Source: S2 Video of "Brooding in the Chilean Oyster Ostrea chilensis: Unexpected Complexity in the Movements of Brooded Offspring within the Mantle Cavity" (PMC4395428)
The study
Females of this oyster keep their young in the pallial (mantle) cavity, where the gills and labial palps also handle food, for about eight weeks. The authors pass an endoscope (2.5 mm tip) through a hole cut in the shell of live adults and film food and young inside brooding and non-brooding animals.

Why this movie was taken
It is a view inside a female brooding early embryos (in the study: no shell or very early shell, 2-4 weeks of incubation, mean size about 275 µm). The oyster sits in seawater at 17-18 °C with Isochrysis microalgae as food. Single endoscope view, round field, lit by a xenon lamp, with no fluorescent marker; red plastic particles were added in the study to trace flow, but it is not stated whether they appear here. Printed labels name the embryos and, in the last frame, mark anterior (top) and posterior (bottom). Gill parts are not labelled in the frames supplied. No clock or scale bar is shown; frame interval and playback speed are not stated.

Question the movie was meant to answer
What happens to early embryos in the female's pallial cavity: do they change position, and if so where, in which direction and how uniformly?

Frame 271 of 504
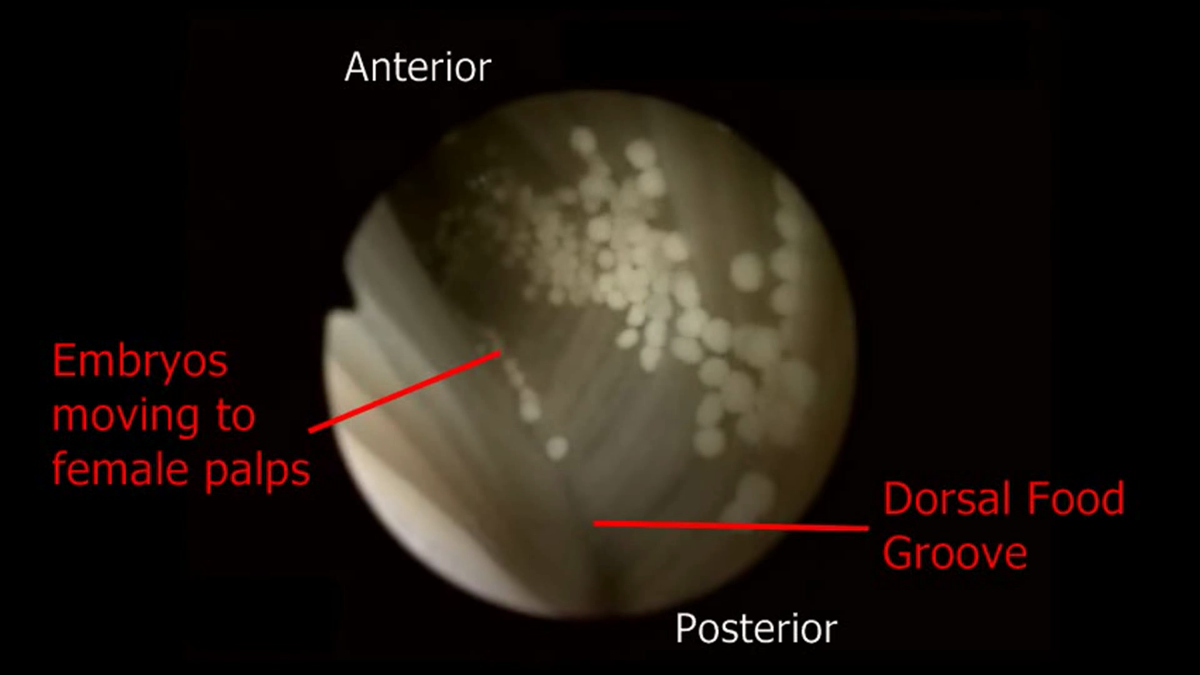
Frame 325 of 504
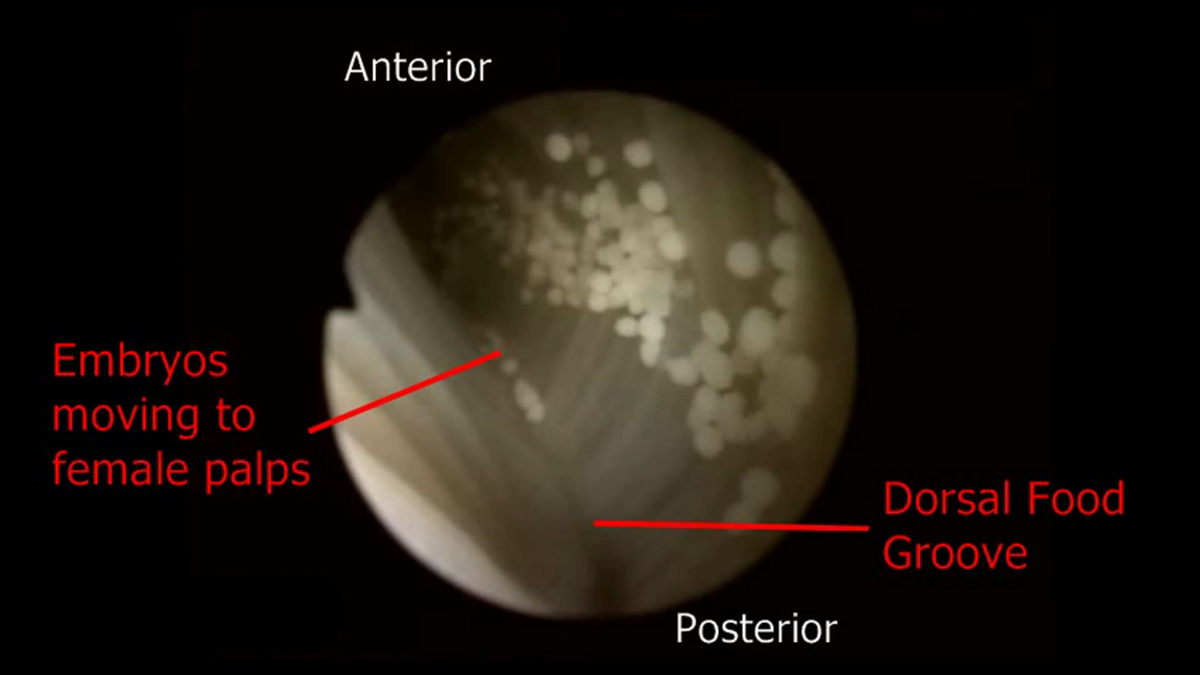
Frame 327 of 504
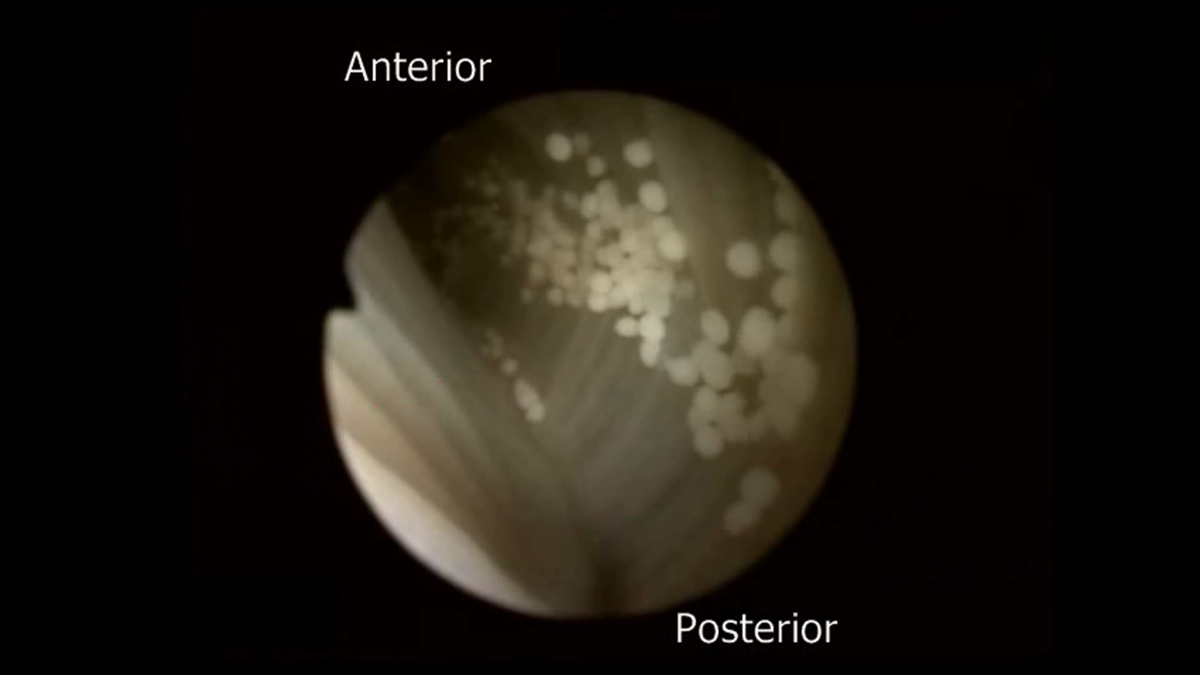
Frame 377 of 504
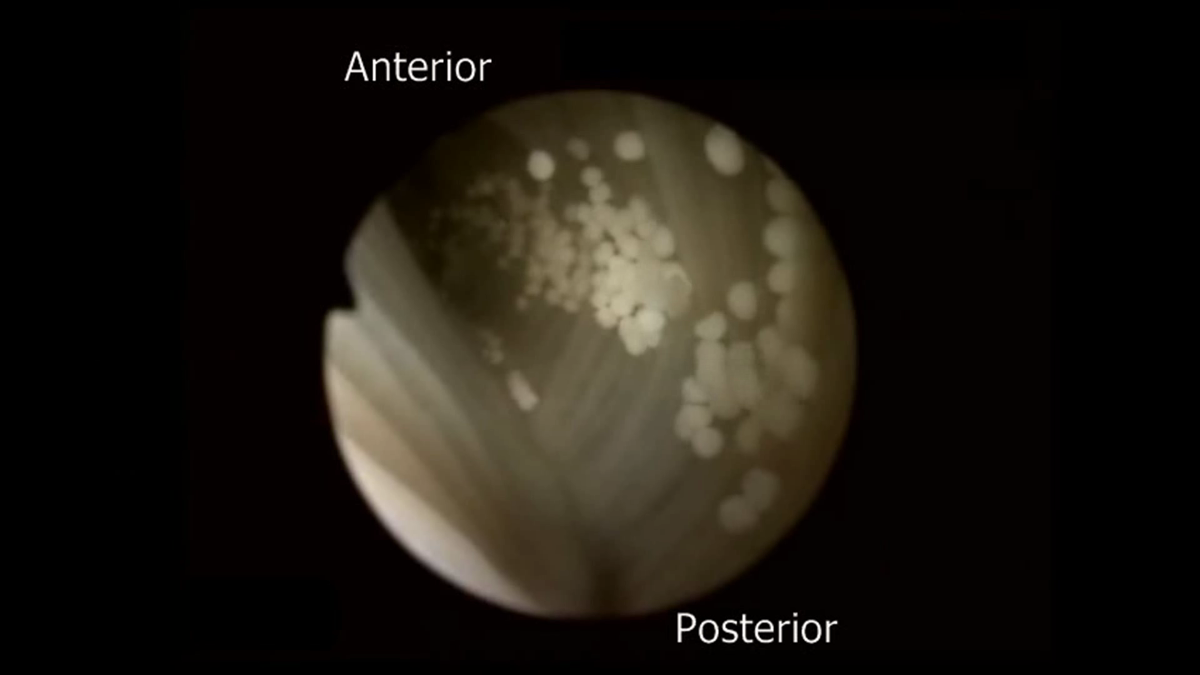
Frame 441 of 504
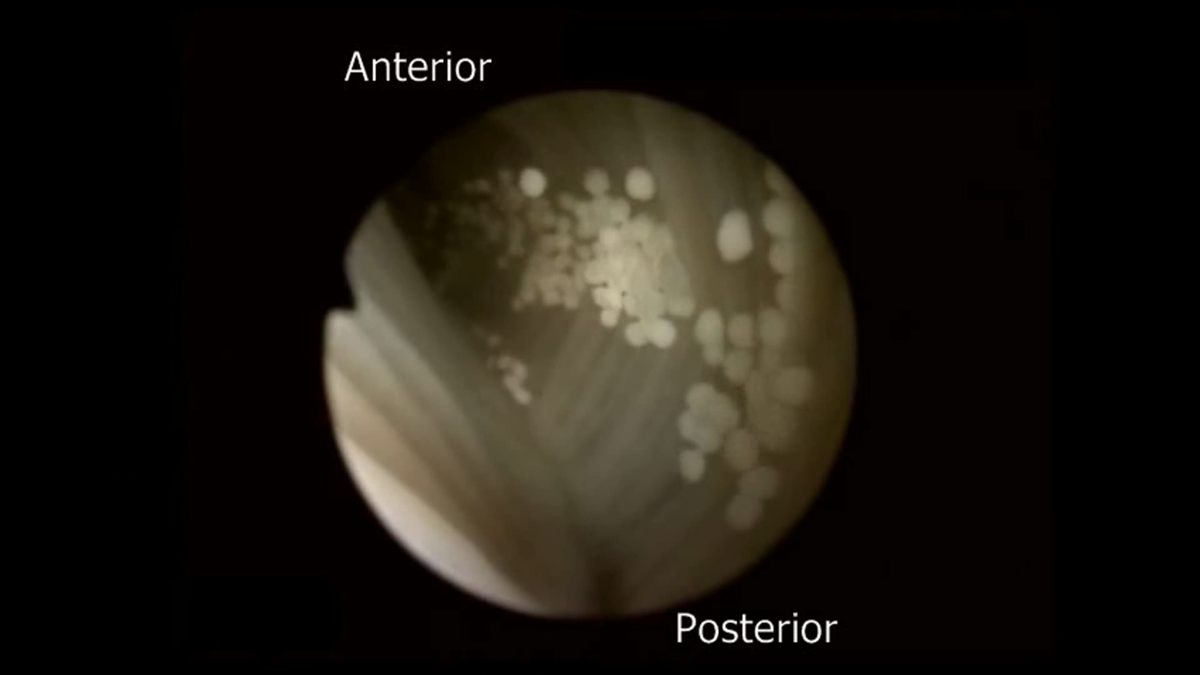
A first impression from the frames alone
Transport changes at several sites within a short window near frames 316-388. Seen: the straggler moves steadily anteriorward until about frame 325, then advances only a small fraction of its earlier pace. At about frame 330 the lone far-side embryo, which had been creeping anteriorward, turns posteriorward. The embryo nearest the groove turns posteriorward at about 316-325, and its companion follows at about 373-388. The group's projecting tip bunches up between 345 and 373. The notes treat these as separate local events. Inference: a shared change in the mother's pumping or ciliary activity, or in resistance to flow between lamellae, may have weakened anterior transport across the view. Against this, the straggler slows as it touches its neighbour, foreshortening grows with depth, the far-margin row keeps creeping anteriorward, and the reversals are not simultaneous.

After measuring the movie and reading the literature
Oyster embryos queue, recycle and perhaps surge together
In this clip from one mother oyster, the slowdown and turn-backs are mostly a queue in a gill groove and what looks like a recycling loop the authors already described; in addition, embryos at two separate places slackened or drifted back together four times, for a reason that was not tested.

The missing evidence comes first. No water tracer, pumping record, clock or second female is available in this view, so no cause can be assigned. The proposed window also fails its own test: 1 of 4 embryos with a tracked turn turned inside frames 316-388; the others turned at 299, 303-309 and 389-401, and two embryos were already moving posteriorward at 205-260.

The recording itself is sound, with no cut near 327, a fixed near wall and even picture updates.

The straggler in the dorsal groove did slow sixfold, near frame 321. It slowed on reaching the end of a train that had been losing speed since about 177 and was already as slow by 285. At one stretch of groove the train end had been slower than the straggler was, so depth is not enough. The train later buckled. It behaves like a queue; its front, and what holds it, are out of sight.

The turn-backs match the loop in the source paper, where embryos lose contact with the lamella, fall toward the dorsal groove and are carried back (Figs 9 and 10). S4 is this recording continued, with printed labels for falling and re-attaching. That each turn in S2 is a loss of contact remains inference.

A narrower form of the shared-change idea remains. Groove and central group, apart across bare lamella, had linked axial velocity (r=0.76), unchanged after removing patches touched by the movie's red pointer lines. Both slackened or moved back in 4 of 4 pulses, near 41, 221, 341 and 461; the far cluster joined in 2 of 4, the far row in 1 of 4. No single pulse carries the result (r=0.72-0.74 without any one), but without all four it vanishes (r=-0.02). Since the pulses were picked from the same data, that count describes them and does not test them. The group reversed sign while the groove only slowed, which a change of playback speed would not do. Three clean tissue profiles did not follow, but deep gill sway is not excluded: other tissue measures correlated up to 0.48, some contaminated or unreliable. In S4 the link is weak (r=0.43, p=0.032), and an earlier coarser analysis there gave no significant link.

Nervous control of lateral cilia in another oyster shows that gill drive can vary; nothing here shows that it did.

Verdict: a groove queue plus the published loop account for most of the listed events. What is left is a possible shared slackening at two sites in one female, a lead for timed recordings.

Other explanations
One lasting weakening of transport at 316-388: 0.05. Against: train slowing from 177, 1 of 4 turns inside, earlier posteriorward movement, groove rebound from -0.4 (near 341) to -6.8 px/20 frames (near 371), far embryos still anteriorward. For: the strongest pulse does fall near 341.

Depth or foreshortening: contributes (0.3). For: speeds fall with depth. Against: different speeds at the same place.

Edit, playback or camera: 0.05. Against: checks. For: none found.

Gill sway carrying embryos as the cause of pulses: 0.2. Against: line profiles of tissue follow neither region in three bands (r -0.25 to +0.06). For or unresolved: a fourth band r=0.16/0.28 with poor matches; a fold box that included groove embryos r=0.40/0.48; near wall r=0.22/0.38 at only 0.18 px; deep lamella patches r up to 0.35 with unreliable matches.

Chance, or pulses picked after the fact: 0.25. For: only four pulses, r=-0.02 without them. Against: surrogates and S4.

Posterior countercurrent as in S11: 0.05. Against: groove medians stay anterior at all times, no mass sweep.

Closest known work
PMC4395428 (source; text, seven figures and four other movies opened) is nearest: same embryos, groove transport and falling loop. What it leaves: the queue at the back of the train, and four shared slackenings of groove and group, in one recording.
PMC4968879 (opened in passages): branchial nerve, serotonin and dopamine change lateral cilia beating in Crassostrea virginica gill; shows that gill drive can vary, not that it did here.
Other hits were seen as openings only; no match among them. Paywalled bivalve literature was not searched.

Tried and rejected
Needed but impossible here: timed raw video, pumping or valve record, water tracer in the same view, a second female in this view.
Long tracks drifted and jumped, replaced by bounded tracks. Phase correlation and patch registration on deep lamella were unreliable, replaced by line profiles, one of four still poor. S4 with 12-frame windows: groove-group r=0.24, p=0.11; groove-far cluster r=-0.25, i.e. opposite in sign; redone with 20-frame windows along the groove (r=0.42, p=0.035), then with overlays masked (r=0.43, p=0.032). These are repeated analyses, so the S4 p values are generous. S2 on 12-frame windows also showed groove-group r=0.71. My first report left fixed red pointer lines in the patch medians; the mask in a check corrects that. A regular period (autocorrelation 0.34 at about 110 frames) was not claimed: too few cycles.

